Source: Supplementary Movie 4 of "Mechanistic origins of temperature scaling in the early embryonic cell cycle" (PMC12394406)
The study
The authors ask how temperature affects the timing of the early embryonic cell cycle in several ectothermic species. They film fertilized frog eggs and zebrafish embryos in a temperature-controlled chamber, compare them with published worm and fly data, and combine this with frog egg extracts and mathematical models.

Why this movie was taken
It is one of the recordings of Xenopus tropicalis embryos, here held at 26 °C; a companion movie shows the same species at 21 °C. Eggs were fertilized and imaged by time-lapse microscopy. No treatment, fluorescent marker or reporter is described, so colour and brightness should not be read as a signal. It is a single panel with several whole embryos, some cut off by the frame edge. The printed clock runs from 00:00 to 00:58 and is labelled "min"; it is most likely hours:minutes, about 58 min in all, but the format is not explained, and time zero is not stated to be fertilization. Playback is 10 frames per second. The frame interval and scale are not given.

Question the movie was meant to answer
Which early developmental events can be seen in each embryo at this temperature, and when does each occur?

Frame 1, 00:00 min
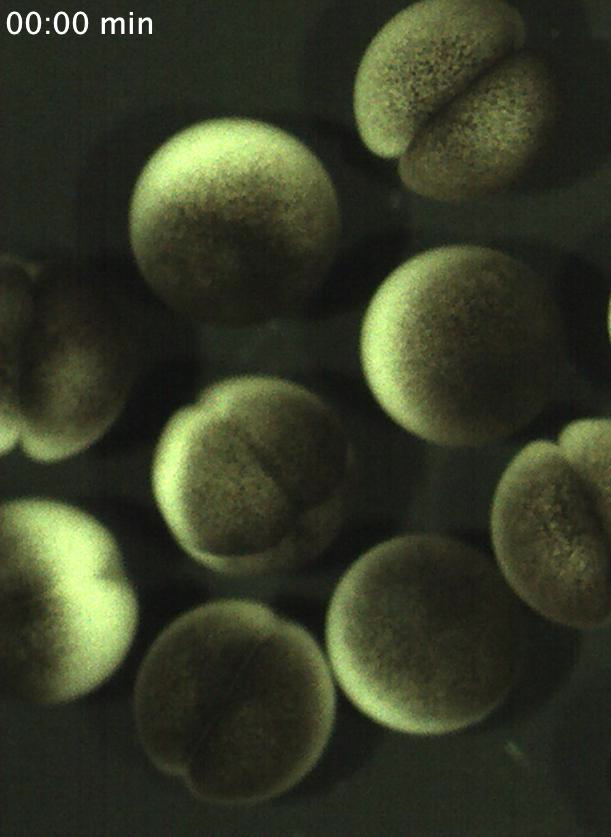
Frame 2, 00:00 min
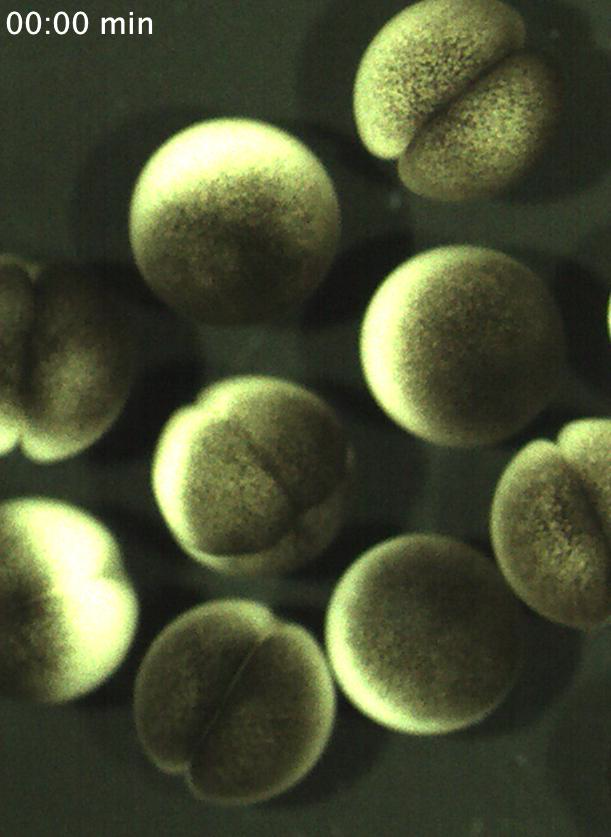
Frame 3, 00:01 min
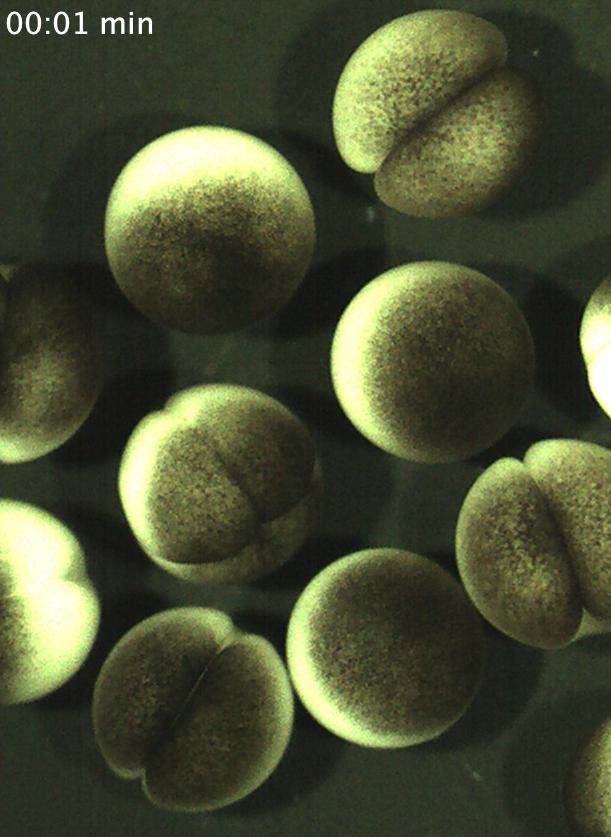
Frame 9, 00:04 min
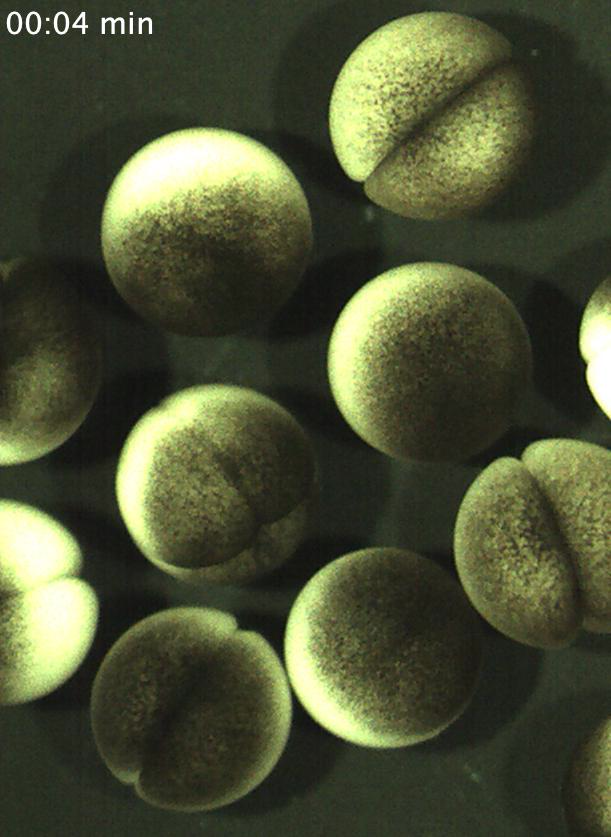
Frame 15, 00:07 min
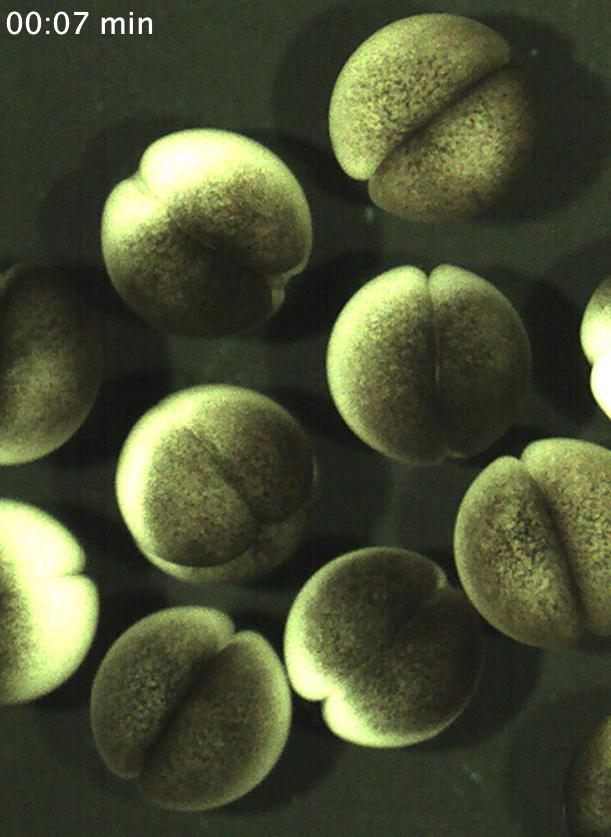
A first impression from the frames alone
The central embryo divides in phase with the leading embryos but has too many cells from the start, which fits a multipolar first division better than simple extra age. Seen: at 00:00-00:01 a diagonal furrow meets a curved boundary, suggesting at least three cells, while the leaders have two. Later rounds come at about 00:35 and 00:48-00:50, close to the right-edge embryo at about 00:36 and 00:48-00:49. Inference: an older normal embryo would have to be ahead by almost exactly a whole number of cycles to share this phase. An egg fertilized with the others but carrying extra sperm centrosomes would share the phase and have extra, uneven cells. Established: polyspermic frog eggs can cleave irregularly at first division. A tilted normal embryo remains possible, because the curved boundary could be a third-cleavage border. No clear furrow near 00:10 was resolved in it, so phase is known only for the later rounds.

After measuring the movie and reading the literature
Extra-celled frog embryo is probably just older
One frog embryo of seven followed has more cells than its neighbours at the start, but a normal, somewhat older embryo seen from the side would look much the same, so a multi-sperm first division is not needed, although this movie cannot rule it out.

The claim is that the central embryo shares the leaders' phase but has too many cells from the start, which would favour a multipolar first division over greater age. What decides cause cannot be seen: the early divisions were not filmed, there is no sperm or spindle marker, and frames 23-64 (about 11 to 32 min) are one repeated image under a running clock.

The extra cells are real, in 1 of 7 embryos followed. A diagonal furrow meets a curved boundary, and a weak line continues beyond the meeting point in all four time windows measured. I therefore count four visible cells, not three. Its later rounds peak at 36.8 and 49.3 min; the top leader's at 34.3 and 47.8 min. The phase is near but offset.

A normal embryo on its side can look like this. In Movie 3 one regular four-cell embryo shows the same diagonal furrow and curved, scalloped boundary, then makes an ordinary third cleavage. Stepping the clock back puts the central embryo's last division at about -0.7 min. If that was second cleavage, it leads the top embryo by about 9 min, so an almost exact whole-cycle lead is not required. The dish is already mixed: three embryos are at first cleavage at about 6 min while two others reach second cleavage at 8-11 min. Movie 3 spans more than one cycle. The X. tropicalis embryos came from another group after superovulation, with no common fertilization time stated.

Four or eight cells at the start? Scaled on the top embryo's known stages, the central embryo has about 16, 29 and 57 cells at three later times, which favours four. But unscaled values are 25, 45 and 90, and the scaling assumes an animal-pole view. Its large cells show about 18% of the surface, far above animal cells at eight cells (3-8%), though vegetal cells could be that large. A pole-on four-cell control did not settle it, and my plane fit failed its control. Either stage is a normal older sibling.

Polyspermy remains possible. A single cut into four at -0.7 min lies within the inferred range of first cleavages. Yet nothing visible requires it: one crossing, steady 12.5-min rounds, and no more uneven cells than in the normal top embryo, among few outlined.

The paper plots only pooled periods, and abnormal furrows in polyspermic frog eggs are already described. I put an older, tilted sibling at about 80% and a polyspermic origin at about 14%.

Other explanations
1) Polyspermic or multipolar first division, about 14%. For: a single division into four at about -0.7 min would lie between the leaders' inferred first cleavage (about -5 min) and the late embryos' (about 6 min), so timing allows it; dispermic eggs can cut several cells at once (established knowledge). Against: one crossing, rounds 12.5 min apart, and the four cells outlined at frame 79 are alike (2.05-2.38% of surface), though they are a selected few. At frame 102 the five outlined range 0.76-1.54%, but the normal top embryo at frame 104 ranges more, 0.66-2.23%.
2) Eight-cell rather than four-cell older embryo (part of the normal-sibling reading), about 20%. For: scalloped edge over a paler band, brightness ratio 1.6-2.0 at lower left against 1.4-2.5 across a neighbour's third-cleavage ring; the large cells could be vegetal cells by size. Against: ratio about 1 or below on the shaded side; the large cells are too big for animal cells; the crossing second meridional furrow is not seen.
3) Lighting or repeated-frame artefact, or another cause, about 6%: furrows change over frames 1-22, and the repeated block starts only at frame 23.

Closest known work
Nearest: PMC12364549 (opened), X. laevis polyspermic eggs scored by asymmetric or incomplete furrows at four cells. Same: the criterion. Differs: other species; the central embryo here shows one crossing.
PMC7876547 (opened): 86.6% of control X. laevis eggs formed symmetric furrows and reached four cells; a polyspermic embryo with abnormal furrows is shown.
PMC3921120 (opened): in vitro fertilized X. laevis batches synchronous to about 5 min, later periods vary about 5% between embryos. Differs: tighter than this dish.
PMC4684228 (opened): X. tropicalis third cleavage lies above the equator toward the animal pole.
Left as new: nothing for the older-sibling reading; for polyspermy, at most one more example.

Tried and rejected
My first reading, an eight-cell embryo two cycles ahead, is now less likely than four cells but not excluded, since the size calibration depends on view. Brightness steps as a pigment test: lighting dominates. Plane fit for unequal halves: failed its four-cell control. Pole-on four-cell size control (7.4-10% per cell): not comparable with a side view, so it neither supports nor refutes. Weak central activity peak in frames 5-19 was not used as a division. Searches found no report of this case.

